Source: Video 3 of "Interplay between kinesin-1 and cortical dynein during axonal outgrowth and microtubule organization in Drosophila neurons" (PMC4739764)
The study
The authors image markers of microtubule plus-ends and minus-ends in cultured Drosophila neurons and S2 cells, and test how microtubule motors affect microtubule orientation as cell processes grow.

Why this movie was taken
It is one of the checks of mouse CAMSAP3, from a family of microtubule minus-end binding proteins, as a marker in Drosophila cells. One living S2 cell coexpresses EB1-GFP (microtubule plus-end marker) and mCherry-CAMSAP3. The colours are not stated in the caption; from the tags, EB1 should be green and CAMSAP3 red. No drug or knockdown is mentioned for this cell. Single panel, after an opening text card. Spinning disk confocal, 100x lens. The printed clock reads 54 s in the last frame; the methods give one image every 2 s for 1 min for EB1 movies, but the interval of this movie is not stated separately. Scale bar 10 µm.

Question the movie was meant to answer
Where are the EB1 and CAMSAP3 signals relative to each other in the cell, and how does each behave over time?

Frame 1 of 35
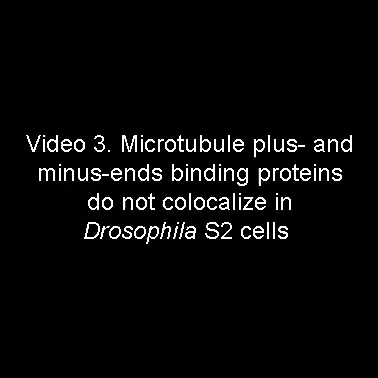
A microtubule is a polar polymer of tubulin with two ends that behave differently. At the plus-end, tubulin adds quickly and growth alternates with sudden shrinkage. EB1 recognises the freshly added, GTP-like lattice there and exchanges within seconds, so in other cells it forms a comet that follows a growing tip and vanishes when growth stops. The minus-end is slower and, when free of a nucleating centre, tends to lose subunits unless it is protected. CAMSAP proteins (Patronin is the fly member) bind free minus-ends and stabilise them, leaving short decorated stretches of lattice. Interphase S2 cells are known to rely little on centrosomes, so they should hold many such free minus-ends.

The S2 cell to be shown carries EB1-GFP and mouse mCherry-CAMSAP3 together. If the mammalian protein reads polarity correctly in fly cytoplasm, CAMSAP3 should mark sites apart from the EB1 comets and move little while the comets advance. That matters because the study uses such end markers to infer microtubule orientation in growing processes.

No cell is visible yet: the opening card only states the authors' conclusion, that the two proteins do not colocalize, which the coming frames must support.

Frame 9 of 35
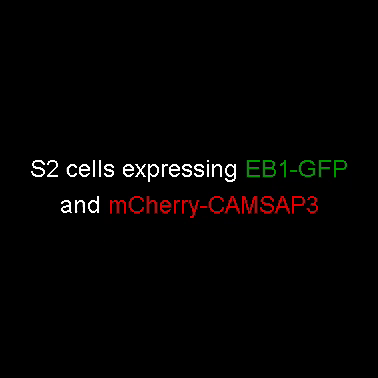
No S2 cell is in view yet, so the microtubules have shown nothing about either end. A second card confirms that EB1-GFP and mCherry-CAMSAP3 are coexpressed and settles which signal reports which protein, an assignment previously inferred only from the tags.

Coexpression lets both ends be read in the same microtubule network, but both proteins are added to the cell's own EB1 and Patronin. In other cells, excess EB1 can spread from growing tips along the older lattice, and excess CAMSAP can lengthen the stabilised stretches near minus-ends. Either would blur the separation of the two ends, so compact, advancing EB1 comets and discrete CAMSAP3 sites would suggest that expression is low enough for each marker to keep its end preference.

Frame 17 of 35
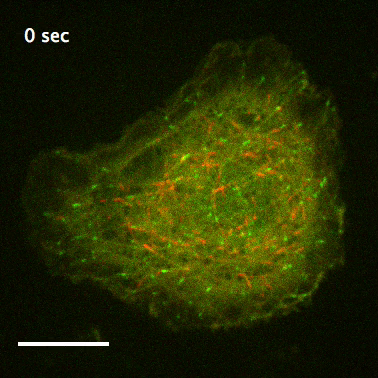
The S2 cell now shows its microtubules with the two ends marked separately. EB1 forms compact spots, mostly around 0.5 µm long, from the cell interior out to the thin margin, as expected if plus-ends are growing in many parts of the cell. CAMSAP3 instead decorates short rods, mostly about 0.5–1.2 µm long, concentrated in the inner cytoplasm and scarce near the edge. Rods rather than dots suggest that it coats a stretch of lattice behind each minus-end, as CAMSAPs do in mammalian cells.

The rods are scattered and point in many directions, with no single focus, which fits a largely non-centrosomal array. Most EB1 spots and CAMSAP3 rods are distinct; the few that touch could be different microtubules crossing, or a short microtubule with both ends close together. Both proteins also have a diffuse, probably unbound, pool, but EB1 does not coat long microtubules, so excess expression has not erased its tip preference. One time point cannot show growth or anchoring.

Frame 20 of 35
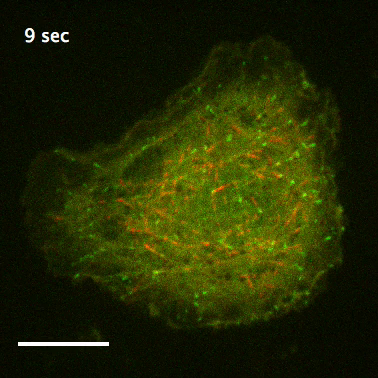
Microtubules are growing at their EB1-marked ends while many CAMSAP3-decorated stretches stay put, the difference in behaviour that the single time point could not show. Over 9 s, 18 of the 40 brightest CAMSAP3 rods stay within 0.25 µm of where they were, including a bright V-shaped pair in the inner cytoplasm, against 5 of the 40 brightest EB1 spots. The few EB1 comets that can be followed advance roughly 0.2–0.4 µm in 3 s, about 0.06–0.12 µm/s, a plausible rate for tubulin addition; faster tips are probably lost between images. One of them starts at the tip of a thin CAMSAP3 rod to the right of the bright pair and moves away in line with it, as expected of the two ends of one microtubule.

Rods that hold still suggest that CAMSAP3 remains on stabilised lattice, and that those microtubules are held by the network or cortex. The hold is not universal: other rods shift or fade, perhaps by sliding or leaving the focal plane. EB1 briefly meets the vertex of the bright pair without displacing it; a comet passing on a crossing microtubule would explain this, but one contact cannot establish it.

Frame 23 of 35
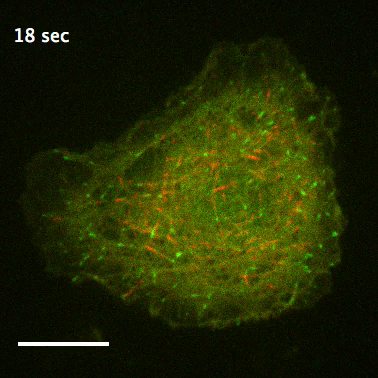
Some microtubules can now be read from one end to the other, with growth directed away from the CAMSAP3-bound end. Beside the long, stationary CAMSAP3 rod on the narrow-lobe side of the cell centre, an EB1 comet in line with the rod moves away from it by about 0.6 µm between 12 and 18 s. That fits a single microtubule with a protected minus-end and a growing plus-end, though a crossing neighbour could look similar. Another comet, nearing the margin opposite the lobe, advances about 0.8 µm in 9 s, a similar rate of roughly 0.1 µm/s.

CAMSAP3-decorated lattice is also moving. Near the edge beside the narrow lobe, the outer end of a thin CAMSAP3 rod advances about 1 µm in 9 s and ends at the margin. Minus-ends are thought to grow very little in living cells (PMC6469034), so sliding is the likelier cause, and kinesin-1 is known to slide microtubules in S2 cells (PMC7021487); no motor is visible here. The bright V-shaped pair still holds its place, while the thin rod to its right shifts about 0.7 µm and swings, which suggests bending or sliding of a loosely held microtubule. Brief EB1–CAMSAP3 overlaps remain local and do not blur the two patterns.

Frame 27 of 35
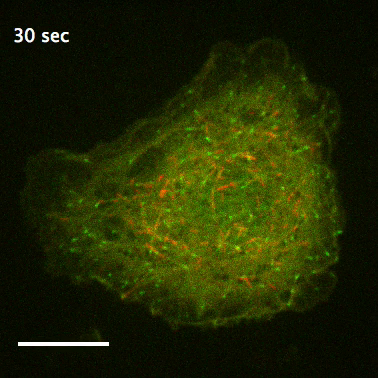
Some plus-ends seem to stop growing while the CAMSAP3-bound lattice remains. The comet in line with the long rod advances once more, to 21 s, and is then lost. A brighter EB1 spot beside it, already separate at 18 s, barely moves for 6 s and fades by 27 s. At the cell centre, a spot at the tip of a thin CAMSAP3-lined stretch also stays put and fades by 30 s, yet much of that stretch persists. Pausing or the onset of shrinkage would explain this, since EB1 needs fresh lattice, though leaving focus could look similar. Growth continues elsewhere: an elongated EB1 streak advances about 1 µm in 9 s and reaches the inner end of the long rod at 27 s.

Anchoring is firm but not absolute: the bright central rod slides about 0.3 µm along its own axis, away from the vertex of the pair, mostly between 24 and 30 s. CAMSAP3 brightens into a patch on the lobe side of the centre, through converging rods, new binding or lattice coming into focus. Above the centre EB1 moves onto a stationary rod by 30 s, as a comet on a crossing microtubule would. At the margin, the rod that moved outward carries EB1 at its outer tip from 21 to 30 s, too long for a simple crossing; another microtubule's stalled plus-end meeting it at the cortex is one explanation.

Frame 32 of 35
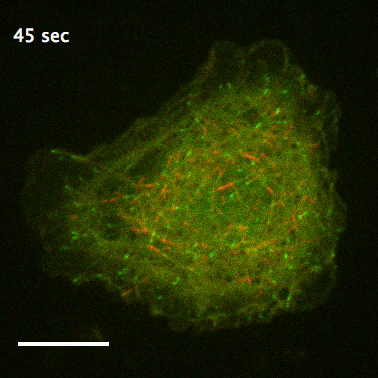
Many CAMSAP3-bound stretches outlast the EB1 comets that visit them. On the rod above the cell centre, EB1 overlaps CAMSAP3 at 30–33 s and then leaves, while the rod stays in place with almost no EB1. This fits a growing tip passing on another microtubule, rather than the two proteins sharing a site. The bright central rod keeps close to its new position over the full 15 s, so its earlier shift was probably a brief slip. At the margin beside the narrow lobe, EB1 on the outer tip of the CAMSAP3 rod lasts until about 42 s and is weaker at 45 s, while the rod remains at the edge; this is the longest overlap so far.

Holding is again imperfect. A rod to the right of the central one shifts about 0.8 µm within 3 s, brightens and then nearly stops, which suggests a short pull or release of tension, or settling into focus. The CAMSAP3 patch on the lobe side of the centre dims by 39 s without its signal appearing alongside, so unbinding or leaving focus is at least as likely as rods separating. At the margin opposite the lobe, the EB1 comet followed earlier has slowed; it advances only about 0.3 µm from 30 to 36 s and dims by 42 s, probably because growth stalls at the cortex.

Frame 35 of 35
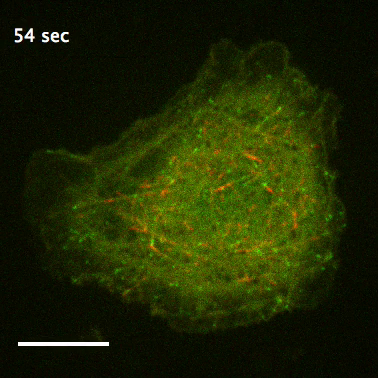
Microtubules keep their two ends mostly distinct to the end of the recording: EB1 spots redistribute within 9 s, while many CAMSAP3 rods are held in place. The rod above the cell centre and the one right of centre end about where they began, and the bright central rod slides about 0.3 µm back toward its starting position, as if a tether pulled it back.

Contacts still occur. At 48 and 54 s an EB1 spot abuts the end of the right-hand rod, which could be a passing tip or the other end of a short microtubule. On the lobe side of the centre, an elongated EB1 signal advances by roughly 1 µm between 45 and 51 s and then stops against the inner end of the long CAMSAP3 rod. It repeats the path of the streak that reached the same rod at 27 s. A second plus-end following the same bundle, or regrowth of the same microtubule after shrinkage, would both explain this, and EB1 left on older lattice is less likely because the signal moves.

Toward the narrow lobe, a faint line joins a stationary CAMSAP3 rod to an EB1 spot nearer the margin, probably one outward-growing microtubule. Overall, the movie supports mainly separate, not perfectly exclusive, end marking; CAMSAP3's minus-end identity is inferred from its known binding, not shown directly here.

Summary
The S2 cell keeps a scattered microtubule array whose plus-ends turn over quickly while many of its CAMSAP3-bound stretches persist for longer. EB1 binds fresh tubulin lattice, so it reports growing tips. CAMSAP3 is known to bind and protect free minus-ends, and here it decorates short rods, mostly about 0.5–1.2 µm long. At 0 s the rods lie mainly in the inner cytoplasm without a single focus, which fits a largely non-centrosomal array, while EB1 spots reach the margin. The few traceable comets advance at about 0.06–0.15 µm/s, and two move away from a rod in line with them. Around 18–30 s some EB1 spots stall and fade, probably because growth pauses or ends, although CAMSAP3 remains nearby; one comet followed from 0 s slows as it nears the edge and dims by 42 s. The central rod and the one above it are recognisable from 0 to 54 s despite small shifts, as if held by the cortex or network. Other rods slip, appear or disappear, and one advances to the cell margin. This arrangement would let the cell remodel its tips without losing the microtubules behind them.

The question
The movie answers clearly for location and partly for behaviour. EB1 and CAMSAP3 mostly occupy separate sites in every cell frame (17–35): compact EB1 spots throughout the cell and at the edge, CAMSAP3 rods mainly inside. Overlaps are few and local. The one above the centre (frames 27–28) clears while the rod stays, as expected for a passing tip, but EB1 on the outer tip of a marginal CAMSAP3 rod lasts about 20 s (frames 24–31). Over the first 9 s, 18 of the 40 brightest CAMSAP3 rods stay in place, against 5 of the 40 brightest EB1 spots. Over the full 54 s only a few individual rods can be recognised, so the CAMSAP3 pattern is slower, not fixed; some loss may be bleaching. Images 3 s apart make most comets hard to follow, microtubules are not labelled separately, and the compressed colours do not allow overlap to be measured reliably. CAMSAP3's minus-end identity therefore rests on other work.

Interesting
Rods that slip and return: the central CAMSAP3 rod slides about 0.3 µm along its axis by 30 s, holds, and moves about as far back by 54 s; another rod moves about 0.8 µm in 3 s. Motors may pull against elastic anchors. The movement is fairly certain, the cause is not. Deplete kinesin-1 or dynein and track rods faster.

A rod driven to the margin: beside the narrow lobe, the outer end of a CAMSAP3 rod advances about 1.4 µm between 6 and 18 s (about 0.12 µm/s), stays at the edge to 54 s, and carries EB1 at its tip from 21 to 42 s. Minus-ends are thought to grow very little in living cells (PMC6469034), and kinesin-1 slides microtubules in S2 cells (PMC7021487), so sliding is likely, with an EB1-marked plus-end perhaps stalled at the same cortical site. The advance is fairly certain; whether the whole rod travelled is not. Label tubulin, photobleach a mark beside it, and image the cortex.

Growth that retraces its path: on the lobe side of the centre, an elongated EB1 signal advances along one line from 12 to 27 s and again from 42 to 51 s, both times ending at the inner end of the same CAMSAP3 rod. It could be a rescued microtubule or successive plus-ends in a bundle, and the rod's site may obstruct growth. The repeated movement is fairly certain. Use labelled tubulin with faster imaging to tell rescue from a second microtubule.

